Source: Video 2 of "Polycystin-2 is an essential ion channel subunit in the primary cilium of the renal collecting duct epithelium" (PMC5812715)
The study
The authors use patch-clamp electrodes to record ion currents separately from the primary cilium and from the plasma membrane of cultured mouse kidney cells, and test whether polycystin-1 and polycystin-2 contribute to them.

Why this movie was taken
It documents the electrode position used for plasma membrane recordings. The cell is a live primary inner medullary collecting duct epithelial cell (pIMCD) from a mouse carrying the Arl13b-EGFP transgene, which marks primary cilia with GFP. The plasma membrane recordings used Arl13b-EGFP:cPkd2 mice (Pkd2 removable with doxycycline); the exact genotype and treatment of this cell are not stated. Single panel, inverted microscope, 60x objective. The label at lower left gives the imaging mode: DIC (white light) or GFP (488 nm light). The glass patch electrode comes in from the right. As in the companion Video 1, the operator changes the focal plane and moves the electrode sideways during filming. Scale bar 10 µm. Frame interval and duration are not stated.

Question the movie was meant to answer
Where is the electrode attached, relative to the cell membrane and the primary cilium?

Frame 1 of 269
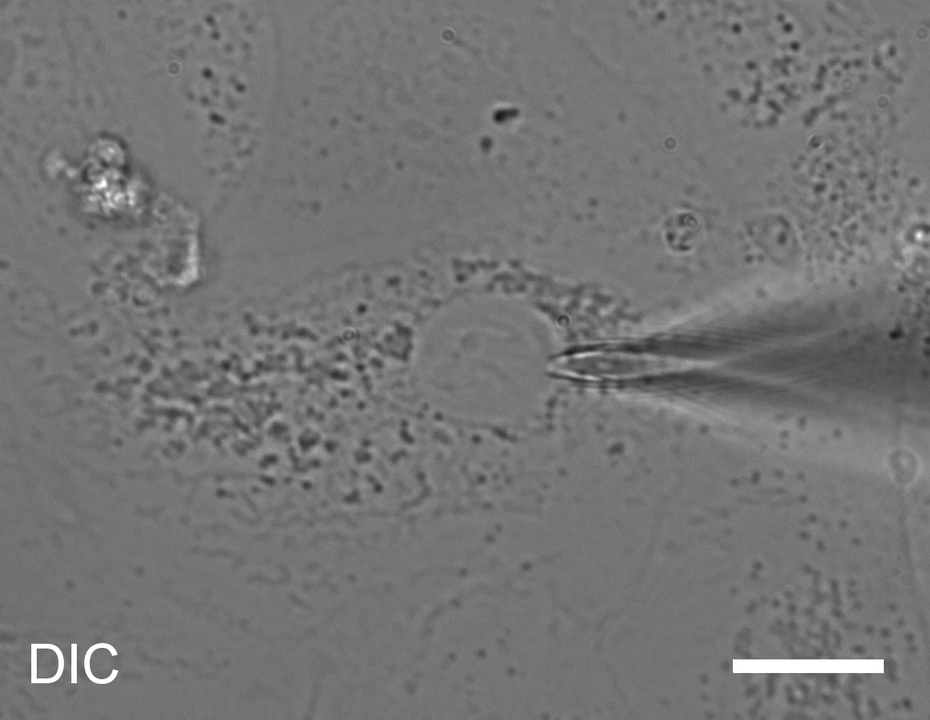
This kidney collecting duct cell has one outer membrane with two specialised regions: the broad plasma membrane over the cell body, and the membrane of a single primary cilium that normally projects from its apical surface. The two are continuous, but a barrier at the ciliary base limits protein exchange, so each can hold its own set of ion channels. Polycystin-2, a cation channel subunit mutated in polycystic kidney disease, is known from other work to concentrate in cilia. Whether it also carries current across the plasma membrane can be tested only by sealing an electrode onto the cell body, away from the cilium.

The cell is spread thin and looks intact, with a smooth, oval nucleus about 10 µm wide holding faint internal structures, probably nucleoli. Granules, likely mitochondria, lysosomes and other vesicles, crowd around it, mostly on the side away from the pipette. The pipette tip already lies at the nuclear margin, so in projection it meets the cell body, presumably touching the plasma membrane above. DIC cannot show whether a tight electrical seal has formed, and no cilium can be identified here; the Arl13b-EGFP signal is needed to place it relative to the tip.

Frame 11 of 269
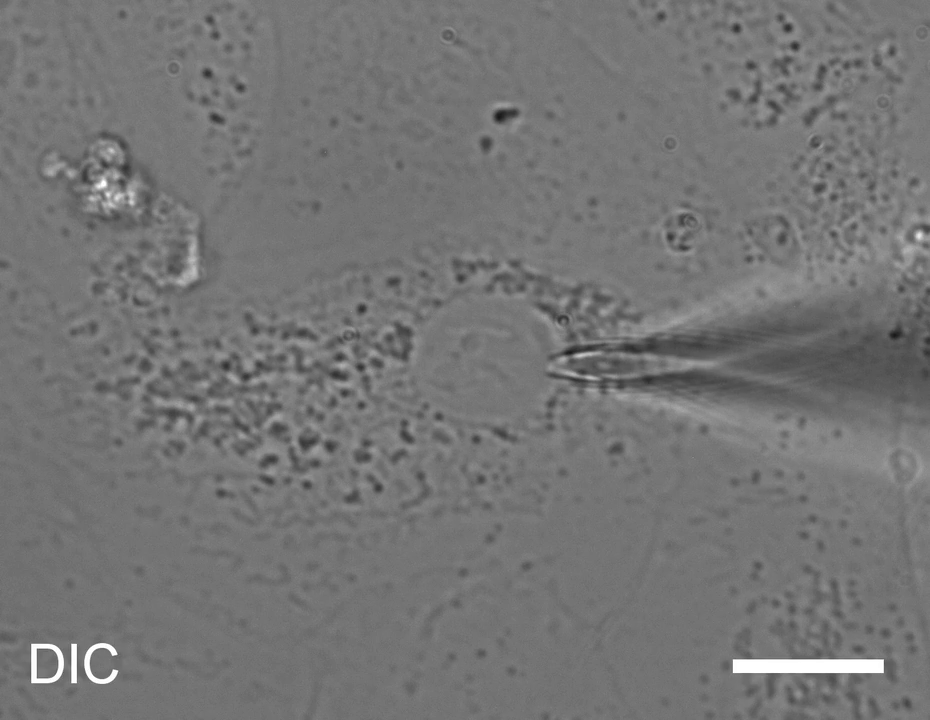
The cell holds steady under the electrode. The nucleus keeps its smooth oval outline, the tip stays at its margin, and the surrounding granules keep essentially the same arrangement, with no swelling, blebbing or retraction of the cell body. The contact is therefore not visibly damaging the cell, as expected if the pipette rests on or has sealed to the plasma membrane without tearing it, although an unchanged picture cannot tell a tight seal from light contact.

The near-stillness of the granules probably reflects a short interval and organelles held in crowded cytoplasm around the nucleus. Without a frame interval it says nothing about whether transport along microtubules is active. Channel opening would not show in DIC either, so a quiet-looking cell could still be passing current. The cilium remains unidentified.

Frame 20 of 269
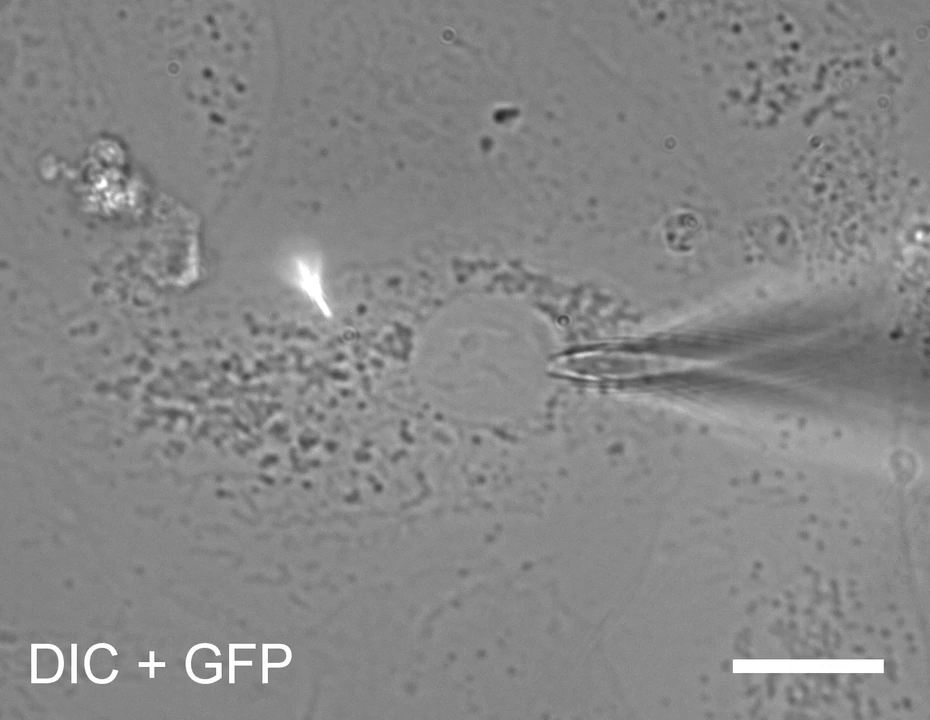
The cell's Arl13b-EGFP now shows where the ciliary membrane lies: a single bright rod, about 5 µm long in projection, beside the granule-rich cytoplasm on the side of the nucleus away from the pipette. It appears because GFP imaging was added, not because a cilium grew. Arl13b is a lipid-anchored GTPase held in the ciliary membrane, which explains why signal is concentrated here with no obvious label over the cell body.

The pipette tip still sits at the opposite nuclear margin, roughly 15 µm from the nearest end of the cilium. The electrode is therefore not on this cilium, and a patch there would sample plasma membrane channels. The cilium probably belongs to the same cell, though the cell borders are too faint to prove it. Its end nearer the nucleus is sharp and the other blurred, so it probably tilts out of the focal plane, perhaps rising from a base at the sharp end. Nucleus and granules are unchanged.

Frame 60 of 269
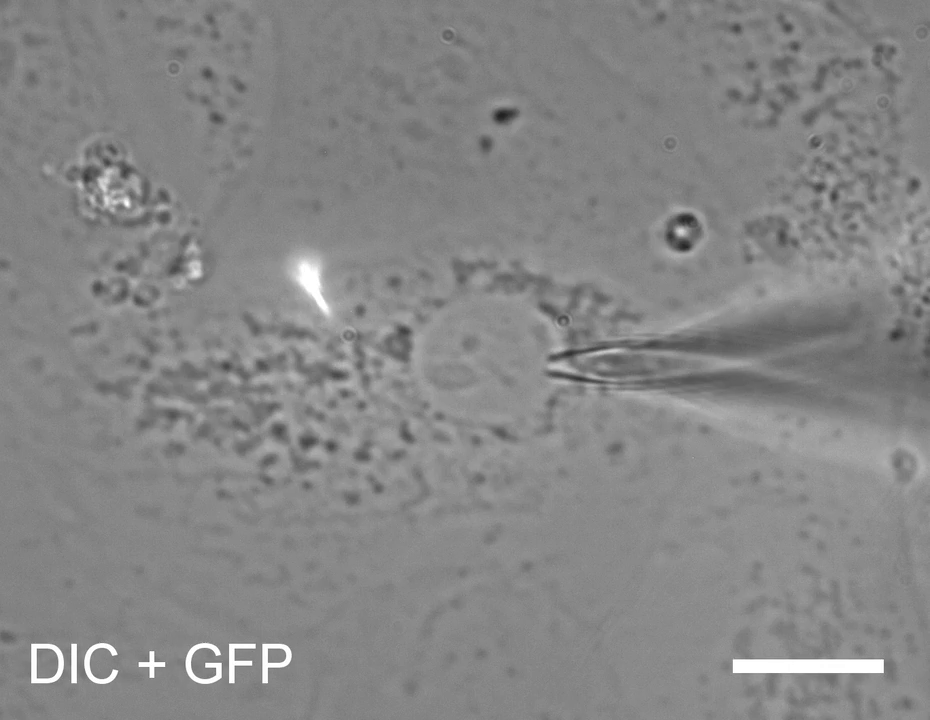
The cell keeps its cilium and the electrode contact well apart, and nothing here suggests a physiological response. Most of the change comes from refocusing: the plane first shifts one way, then jumps to a level where the granules blur while the pipette walls sharpen right up to the tip. This plane is probably nearer the apical surface. The tip was just as sharp earlier at the granule level, however, so in this thin cell its height relative to the organelles cannot be resolved; contact with the plasma membrane above them remains the likely reading.

The Arl13b-EGFP-marked ciliary membrane stays in place and keeps its direction. Its far end looks more compact at this level, while the end nearer the nucleus stays narrow. That fits a cilium leaning up from a base at the narrow end, though glare from the bright signal leaves this tentative. The nucleus keeps its outline and now shows two darker rounded bodies, strengthening the case for nucleoli. With no visible swelling or blebbing, the cell seems to tolerate the contact, but whether the patch is sealed remains unknown.

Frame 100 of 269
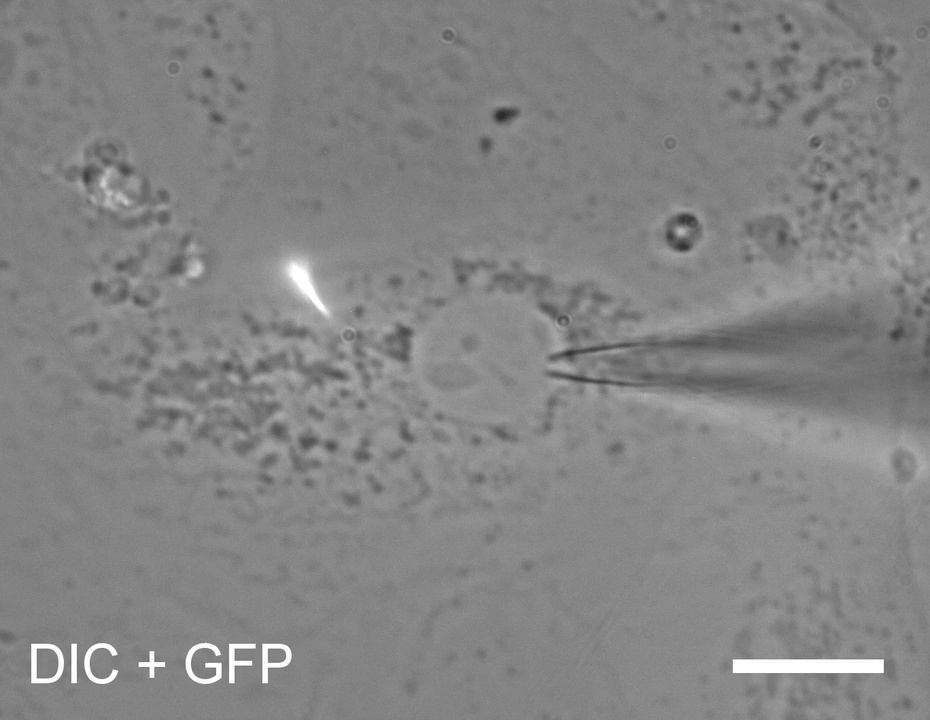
The cilium begins to lean over, while the cell body and the electrode stay still. At frame 100 focus has returned close to its frame 60 level, where the granules look almost identical, yet the Arl13b-EGFP-marked shaft has turned by about 9° and its far end lies about 0.7 µm further from the nucleus. Refocusing therefore cannot explain it. The whole visible shaft turns together about a base that holds, which suggests swinging at the anchorage more than bending along the shaft; rigid-body rotation of this kind is known in primary cilia under flow [PMC3555858]. The pipette has not moved sideways, so it is not pulling the cilium; moving medium is a guess.

The cilium's height also shows more clearly as focus rises and returns. Where the organelles blur and the pipette is sharp further up its shaft, the plane must be higher, since the pipette descends from above. There, Arl13b-EGFP shrinks to a short, compact streak towards the far end; back at granule level the narrow end nearer the nucleus is sharp again. This strengthens the reading of a cilium rising from a base at that end.

The tip stays close to the thin cell body, about 15 µm from the ciliary base. The nucleus and granules look undisturbed.

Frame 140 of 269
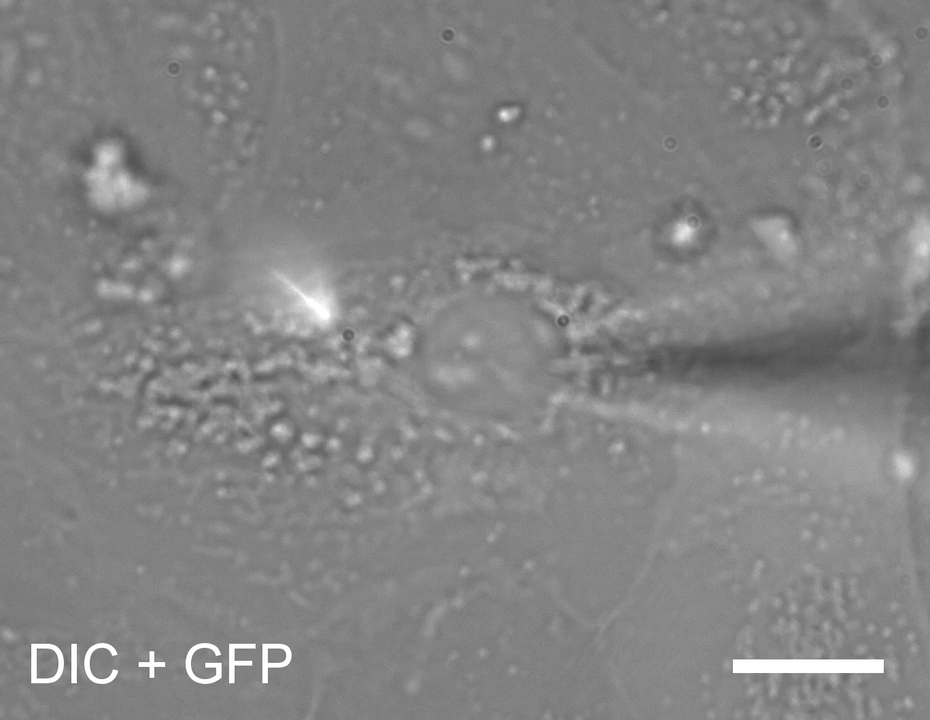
The cilium leans further as focus moves steadily down through the cell. The line of its Arl13b-EGFP signal turns by roughly another 10-15° in the same direction as before, about a base that holds position. The focal level also changed, so part of this could be optical. The pipette has not moved sideways and the cell body shows no visible response.

The focal run shows how the layers stack. The pipette shaft blurs first, then its tip, as the granules pass from dark, through faint, to bright, a focus effect that also reverses the nucleolus-like bodies. The tip is still thin-walled and sharp where the granules are faintest, that is, close to their own focus, so it lies at or near the level of the cell's organelles, as expected for contact with the surface of so thin a cell.

The cilium fits this geometry. Its end nearer the nucleus becomes the brightest, while the far end spreads into haze, as expected for a low, anchored base with a shaft rising towards the medium. The thin line still crossing the haze may be partly optical.

Fine lines now meet in a Y beyond the nucleus, probably borders with neighbouring cells. None is evident between cilium and nucleus, which modestly supports their belonging to one cell.

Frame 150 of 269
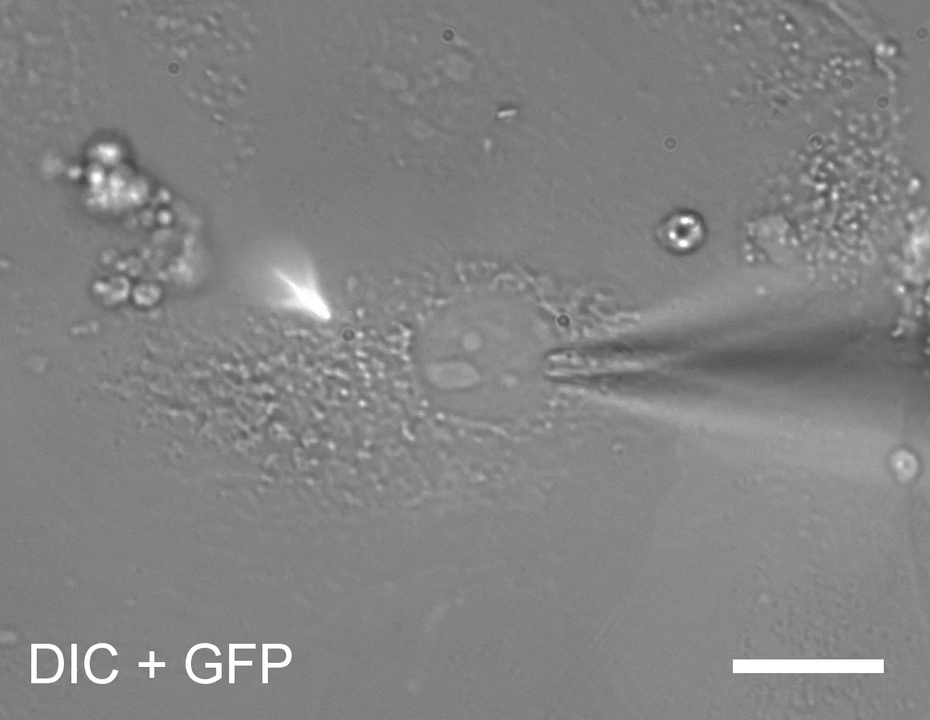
The cell is still intact under the electrode, and it shows no visible response as focus returns to the contact level. The tip's two thin walls are crisp at the nuclear margin, along with fine granules and three clear nucleolus-like bodies, the largest about 3 to 4 µm long. Within the depth of focus, this thin cell does not let us separate apical membrane from the organelles beneath it. The nuclear outline shows no obvious dent, so the tip is probably resting on the membrane rather than pushing deeply into the cell.

The cilium's Arl13b-EGFP is brightest and narrowest at the end nearer the nucleus and fans into haze at the other, supporting a base near cell-surface level and a shaft rising above it. The lean is now steady: refocusing changes the shaft's direction by only about 2°. Compared with the similar focal level passed on the way down, it lies about 7° further over, so the earlier turn was largely real. The fan is probably out-of-focus light, not a branched or second cilium. The base remains about 15 µm from the tip, consistent with a plasma membrane recording site.

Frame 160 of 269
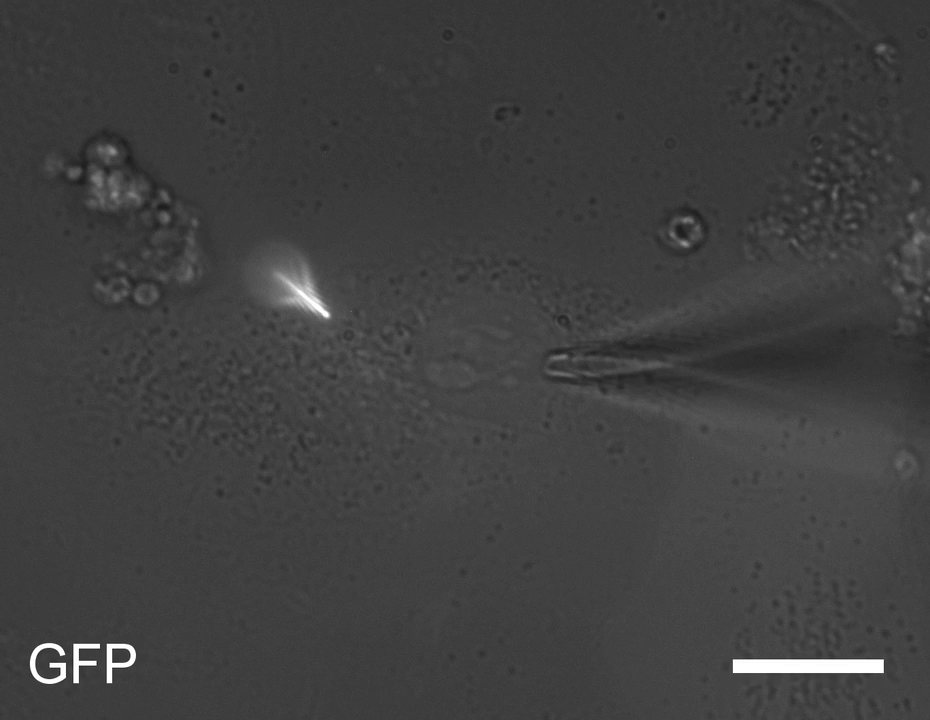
The cell keeps its ciliary membrane in the same place and at the same lean, and shows no visible response to the electrode. With the white light dimmed, Arl13b-EGFP stands out as a narrow rod about 4.5 µm long, with no comparable signal over the cell body or at the pipette tip. This fits Arl13b being held in the cilium, and gives no sign that the electrode touches or has captured ciliary membrane. The cell outlines remain visible, so this is not a pure fluorescence view, and faint plasma membrane label could be missed.

Granules turning dark again, here and in neighbouring cells, point to a slightly higher focus. The part of the rod near the base is bright and sharp, so that is the shaft itself. The thin line running on through the haze follows the shaft's direction but is probably partly optical, since the far end came into compact focus only at higher levels (around frames 80-97), where the base had blurred. The haze there fits a distal part still rising out of focus. The base has not moved and the sharp tip remains about 15 µm away, still supporting a plasma membrane contact.

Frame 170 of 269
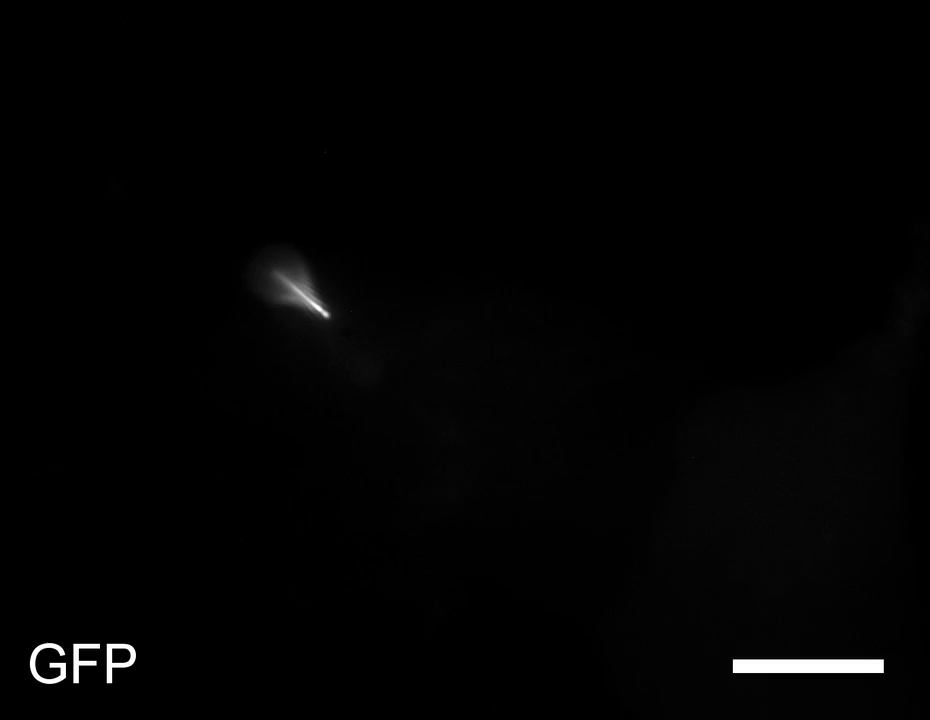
The cell keeps its Arl13b-EGFP almost entirely in the cilium, now clear because the white light is off and fluorescence stands alone. The ciliary membrane is one unbranched rod, still about 5 µm long in projection, with its base unmoved. Haze around the far end persists without white light, so it is emitted GFP light, fitting a distal shaft rising out of focus.

Against the darker background, the cell also shows a very faint rounded patch about 4 µm from the ciliary base, toward the nucleus, and two still fainter patches beside the nuclear margin. They could be Arl13b-EGFP on internal membranes en route to the cilium, or autofluorescent lysosomes; one frame cannot decide. A neighbouring cell beside the pipette shaft glows weakly throughout, more than this cell's body, from either low-level cell-body label or autofluorescence. Its edge follows the cell border seen earlier in white light, so the difference is between cells rather than uneven illumination.

The glass is invisible here, but where its tip last sat, about 15 µm from the base, there is no distinct GFP signal. This argues against ciliary membrane there, though not against a little plasma membrane Arl13b.

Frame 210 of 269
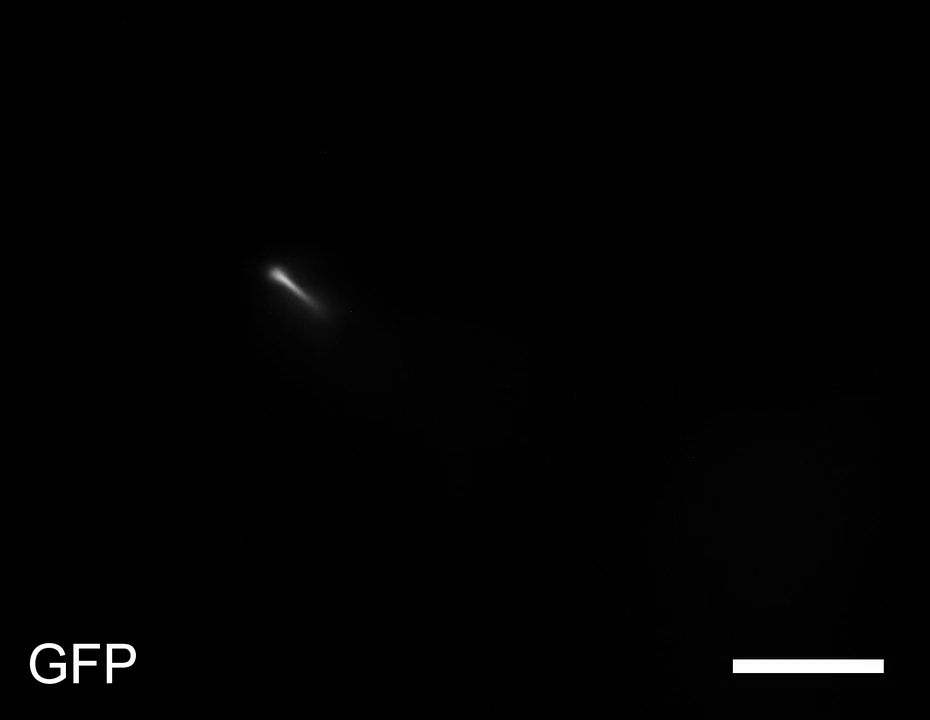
The cell's cilium shows its slope as focus passes along it: the Arl13b-EGFP-marked base, sharp at first, gradually fades into blur, while the haze around the far end, about 4 µm across, shrinks steadily to a compact spot about 1 µm wide. The earlier DIC views indicate that this is upward focusing, so the cilium rises from a low base to a free tip in the medium. Its true length must therefore exceed the roughly 5 µm seen in projection.

The fan resolving into one end confirms a single, unbranched cilium. The bulb left at the tip is probably remaining defocus rather than a swelling or Arl13b build-up. The tip stays in place, so there is no visible sway now.

The faint patch near the base and the neighbour's glow also fade, as expected if they lie lower, in cell bodies, though bleaching may contribute. This does not settle what the patch is. The electrode is invisible here, but no ciliary signal appears at its last known site.

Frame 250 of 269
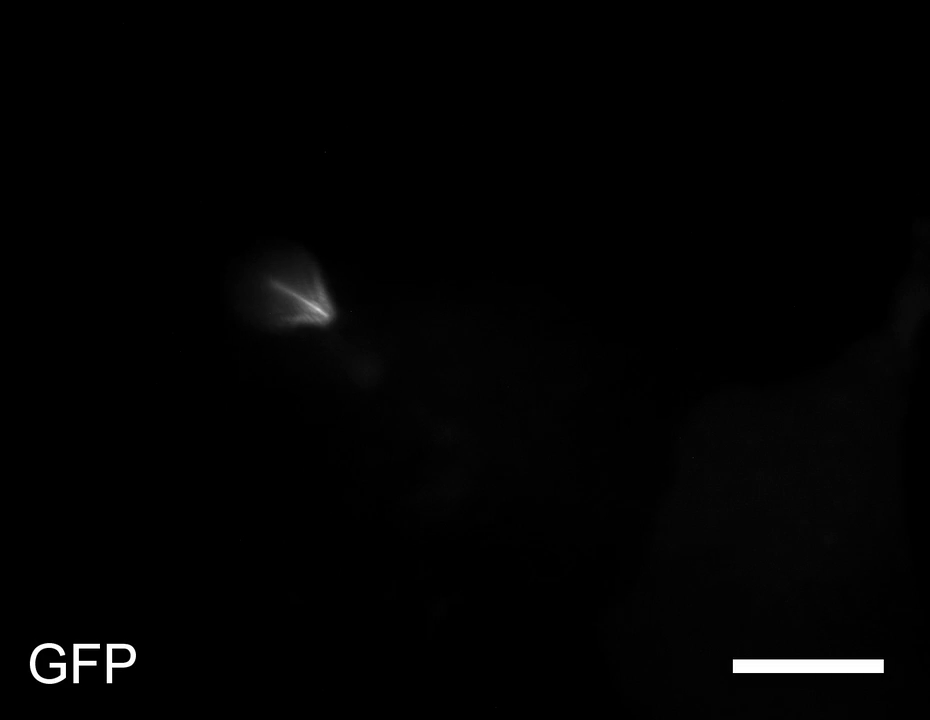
The cell's cilium keeps its structure: focus now travels back down it, and the Arl13b-EGFP pattern runs in reverse. The free tip blurs first, the shaft sharpens toward its base, and the base then broadens into a V-shaped fan about 6 µm wide. This order supports a shaft rising from an anchored base, which stays in place. With even the base now losing focus, the plane is probably below most of the cilium, so the line through the fan is at least partly optical, though it follows the shaft's direction.

The shaft has also leaned a little further, by about 6°, in the same direction as its earlier turn. The lean is already clear around frame 240, at a focal level close to that of frame 170, so it is probably a real small movement and not only refocusing.

The faint patch about 4 µm from the base, the two beside the nucleus and the neighbour's glow all return to at least their frame 170 strength, so bleaching was not the main reason they faded. They lie lower, fitting cell-body signal, although internal Arl13b and autofluorescence remain indistinguishable. No distinct ciliary signal appears at the electrode's last known site, but its present position cannot be checked without white light.

